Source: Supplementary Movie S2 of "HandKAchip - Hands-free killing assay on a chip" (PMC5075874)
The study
The authors keep adult C. elegans in microfluidic chambers with a constant flow of bacterial suspension, image them automatically, and use image analysis to follow survival and other aspects of infection without handling the animals.

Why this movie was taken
It accompanies the part of the study on scoring individual worms as live or dead from images alone. Wild-type worms are exposed to the pathogenic bacterium Pseudomonas aeruginosa strain PA14 at 25 °C. Transmitted-light bright-field, single panel, no fluorescent marker; grey level reflects how much light passes through. The regularly spaced circles are the chamber's hexagonal array of micro-pillars, among which worms can crawl. The view appears to be a small part of one chamber, so worms may enter or leave it. One frame per hour; the printed clock runs from 0 h to 6 h. Whether 0 h is the start of exposure or a later point in the infection is not stated. Scale bar 500 µm.

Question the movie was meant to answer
How do the position and bright-field appearance of individual worms compare from hour to hour, and can these images be used to judge each worm's state?

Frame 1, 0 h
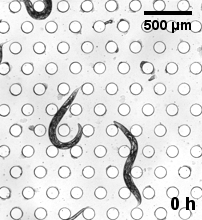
Adult C. elegans crawl by alternately contracting dorsal and ventral body-wall muscles against a pressurised, flexible body, and the pillars give them something to push on. The muscular pharynx pumps in and grinds the bacteria flowing past and passes them to the intestine. Here that food is P. aeruginosa PA14, which in plate assays colonises the gut and kills worms over days as defences and tissues fail. The experiment asks whether hourly changes in posture, position and tissue contrast reveal each worm's state.

Two whole worms, each about 1 mm long and so of adult size, lie among the pillars, one hooked around a pillar and the other in a shallow S; parts of others reach the edges of the view. Their trunks are dark and finely textured, as expected where granule-rich intestine and gonad scatter and absorb light, while the tapered ends transmit more. Both bodies have continuous outlines and structured interiors, with no obvious gross tissue breakdown.

The smooth bends fit working muscle and normal crawling, but a paralysed or recently dead worm could also rest curved against pillars. Bacteria in the gut cannot be resolved, so infection stage is unknown. One image cannot establish life; movement in later frames can.

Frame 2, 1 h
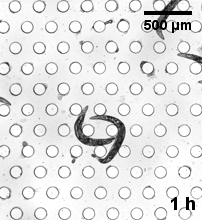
At least some worms in the chamber are probably alive and crawling, because within an hour the whole population in view has rearranged. The places held by the hooked and S-shaped worms are empty. Two adults now bend around neighbouring pillars and touch, and parts of others appear at different edges.

Working body-wall muscle, driven by alternating dorsal and ventral motor neurons, would produce these new bends. Flow could carry a limp body, but one steady current does not easily explain such varied new postures. Healthy adults crawl about a body length every several seconds, so an hour lets them travel far; these two may not be the same individuals as before, and no path or speed can be inferred.

Both worms keep smooth outlines and dark, granular trunks with paler tips, so there is still no sign of gross tissue breakdown. Early gut colonisation by PA14 could be present without showing. Their contact may be chance crowding between pillars.

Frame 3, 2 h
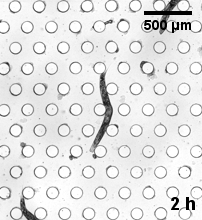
The worms are still redistributing themselves, which strengthens the case that muscle and motor circuits work in at least some of them. The touching pair has separated and left its curled postures; one whole adult, about 1 mm long, now threads between pillars in a long, shallow wave, while another reaches in at the lower edge. Alternating dorsal and ventral contractions against internal pressure would produce such a wave, with the pillars as footholds. This adult could be one of the pair or a newcomer.

Its blunt, translucent end is probably the head, where the pharynx lacks dark gut granules, and the finer point at the other end the tail. The paler mid-body patch may be uterus or gonad displacing intestine; it is not evidence of tissue breakdown.

By contrast, a body at the upper edge lies almost where one lay an hour ago, slightly shifted and straighter. It may be a resting or sluggish worm, or a different one, so near-repeated position alone cannot show death.

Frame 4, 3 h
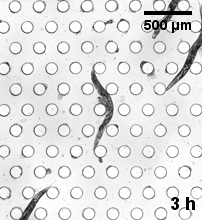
Muscle activity probably still drives most of the rearrangement. Another adult now reaches in from the right, its slender tip between pillars, and the worm at the lower edge has a new posture and shows a fine, whip-like tail.

The central adult lies in almost the same place but bends more deeply, with a faint whip-like tip still at the end that carried the tail an hour ago, so it has probably not turned round. It may be dwelling or slowing. The main new event is at its mid-body, near where the vulva would be expected: a frayed bundle of granular, streaky material fans out from the inside of the bend, against a pillar that was bare before. Tissue pushed out through the vulva would explain this, but laid eggs, larvae hatched inside the mother or a trapped bacterial clump remain possible. The rest of the outline stays continuous and the trunk is still mostly dark, so this alone does not show death.

The upper-edge body extends slightly farther into view, its end blunt and translucent like a head. That favours a sluggish live worm, but loose clumps have also shifted, so passive displacement remains possible. Pale streaks inside the newcomer may be reproductive tissue and do not establish damage.

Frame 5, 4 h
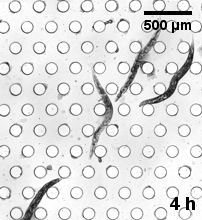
The worms now diverge in state. The central adult is probably dead or dying: it keeps almost the same bend, while its tail and its whole head-side half have turned pale and patchy, the head side losing about a quarter of its darkness in an hour. This is expected if gut granules and other light-scattering tissue are breaking down or leaking out, and it makes the dwelling I suggested at 3 h less likely. Most of the bundle beside its mid-body has gone, leaving a few fragments near the pillar, which fits released material being washed away. One end has shifted slightly; flow could do that.

The worm at the right has come fully into view as a dark, deeply curved adult with a blunt head end leading and a whip-like tail trailing, best explained by active crawling. The lower worm has shifted by about 0.15 mm at its tail and bent it aside, so weak movement or drift is enough.

A third adult, possibly the upper-edge one, lies nearly straight with a mottled interior; a round structure about 0.13 mm from its lower tip may be the terminal bulb of the pharynx. Straightness and mottling suggest weak or lost muscle tone, so flow may have carried it. The clump at its mid-body was already on the pillar, but the new haze beside it could be leaked material.

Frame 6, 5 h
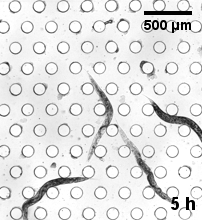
The chamber now holds worms in two clearly different states. The central adult has held the same bend for a third frame, its ends only slightly displaced. Its head-side half is a little paler overall, with a sharp dark kink where it meets the trunk and a pale stretch just beyond, while the trunk behind stays fairly dark. Loss of pressure and breakdown of tissue inside a persisting cuticle, starting on the head side, would explain this, so death is now the best reading, with pillars holding the limp body.

The dark adult at the right has either turned round or been replaced: a whip-like tail now points inward where a head pointed an hour ago, and the trunk leaves the view in a smooth wave, which fits active crawling. The lower worm is still dark; it has a sharper, multiple bend and has slid about 0.25 mm farther into view tail first. The new bends favour slow backward movement by a living worm, although flow may have helped.

The straight, mottled adult is gone from its pillar. A similar one, perhaps the same, lies about 1 mm away with roughly its first third nearly transparent, suggesting tissue loss; flow could have carried it, but weak crawling remains possible. The clump stayed behind while the haze vanished, so the clump belongs to the pillar and the haze's origin remains uncertain.

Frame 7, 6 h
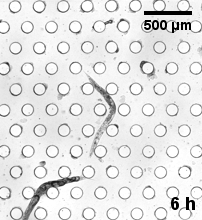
The central adult continues to break down, which strengthens the reading that it is dead. It keeps its bend for a fourth frame, while its head-side half has lost about another quarter of its darkness and is now nearly transparent and speckled; the trunk toward the tail has paled much less. Gut and gonad tissue is probably disintegrating inside a persisting cuticle, most advanced on the head side. The dark kink has smoothed out and the bend has come away from its pillar, while a fragment of the earlier mid-body material stays where it was, now separated from the body. Flow acting on a limp body could do this, so the kink was not a lasting collapse.

The lower worm may now be failing too. Its tail tip is almost exactly where it was an hour ago, and its uniform dark trunk has become blotchy, broken into dark, sharply edged blocks that end abruptly before a clear tail tip, perhaps because the intestine is shrinking or breaking up. Its front part has straightened and turned greyer, so weak movement or passive straightening remains possible.

The dark, smoothly curved adult has left, probably by crawling. The straight, mottled one has also gone, but flow could have removed it, so absence alone cannot score life. Persistent posture combined with tissue clearing is the stronger sign of death.

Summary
C. elegans crawls by contracting dorsal and ventral body-wall muscles against internal pressure. Its granule-rich intestine and gonad make a living adult look dark; in dead worms that tissue breaks down and the body clears. Between 0 and 2 h the worms in view rearranged completely, and all had continuous outlines and dark trunks. One adult settled centrally by 2 h, bent more deeply by 3 h as a frayed bundle of material appeared at its mid-body, then kept nearly that bend. From 4 h its tail and head-side half became pale, at 5 h a kink marked the border of the paler half, and by 6 h the head side was nearly transparent, with over half its 2 h darkness lost, so it was probably dead. A dark adult at the right probably crawled in and out between 3 and 6 h. A straight, mottled adult at 4 to 5 h was probably weak or dead and carried by flow. The lower worm changed posture until 5 h while shifting only a few tenths of a millimetre per hour after 3 h; at 6 h its tail had stayed put and its contents were blotchy. PA14 probably caused this decline, but the movie has no unexposed control.

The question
Partly. Live and dead extremes separate well: the central adult repeats its bend from 3 to 6 h while clearing, whereas the dark adult changes posture or place between 3 and 5 h and is gone at 6 h. The paper's hourly recording of a whole chamber agrees: late in it, dark bodies rarely lie in the same place one hour later (under 1 in 10), while pale ones usually do (about 6 in 10). Posture change together with dark tissue therefore supports life, and fixed posture with progressive clearing supports death. Neither cue suffices alone. In that recording some cleared bodies still shift or crumple, and at least one dark body lay nearly still for hours before clearing. Here the upper-edge worm was nearly still yet not clearly dead at 2 to 3 h, the straight worm could have drifted, and the lower worm at 6 h remains undecided. Hourly frames leave identities uncertain and cannot time death exactly; the central worm probably died between 2 and 5 h. No independent test, such as touch, confirms any state. Cleared bodies become common in the whole-chamber recording only after about 45 hourly frames, so 0 h here is probably late in infection.

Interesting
1. The central adult cleared unevenly: its head-side half lost about 55% of its darkness between 2 and 6 h, the tail-side half about a third, although the tail itself paled early. In other work, intestinal cell death at organismal death usually starts at the front of the gut and spreads backward (PMC3720247). That could explain the pattern, but leakage or bacterial growth could too. I am fairly sure of the pattern, not the cause. Gut death fluorescence with fluorescent PA14, imaged every few minutes, would test it.

2. The lower worm's uniform trunk broke into dark blocks between 5 and 6 h while its tail held still. In other work, dying C. elegans show a brief muscle contraction that shortens the body and precedes intestinal necrosis (PMC5863043). The central worm was not measurably shorter at 3 h than at 2 h, so its deeper bend gives no evidence of this contraction, and hourly frames would probably miss it. Calcium imaging and gut death fluorescence in the lower worm would test whether the blocks are intestinal necrosis.

3. Material fanned out from the central worm's mid-body at 3 h, before clearing was obvious, had mostly gone by 4 h, and left a fragment that stayed in place when the body moved off at 6 h. A clump carried by the worm is less likely than material released near the vulva: extruded tissue, eggs or internally hatched larvae. Small, larva-like worms lie near a dying adult in the whole-chamber recording, so hatching is possible. Confidence is moderate for release, low for what it was; higher magnification and sterile or gonad-labelled worms would distinguish these.

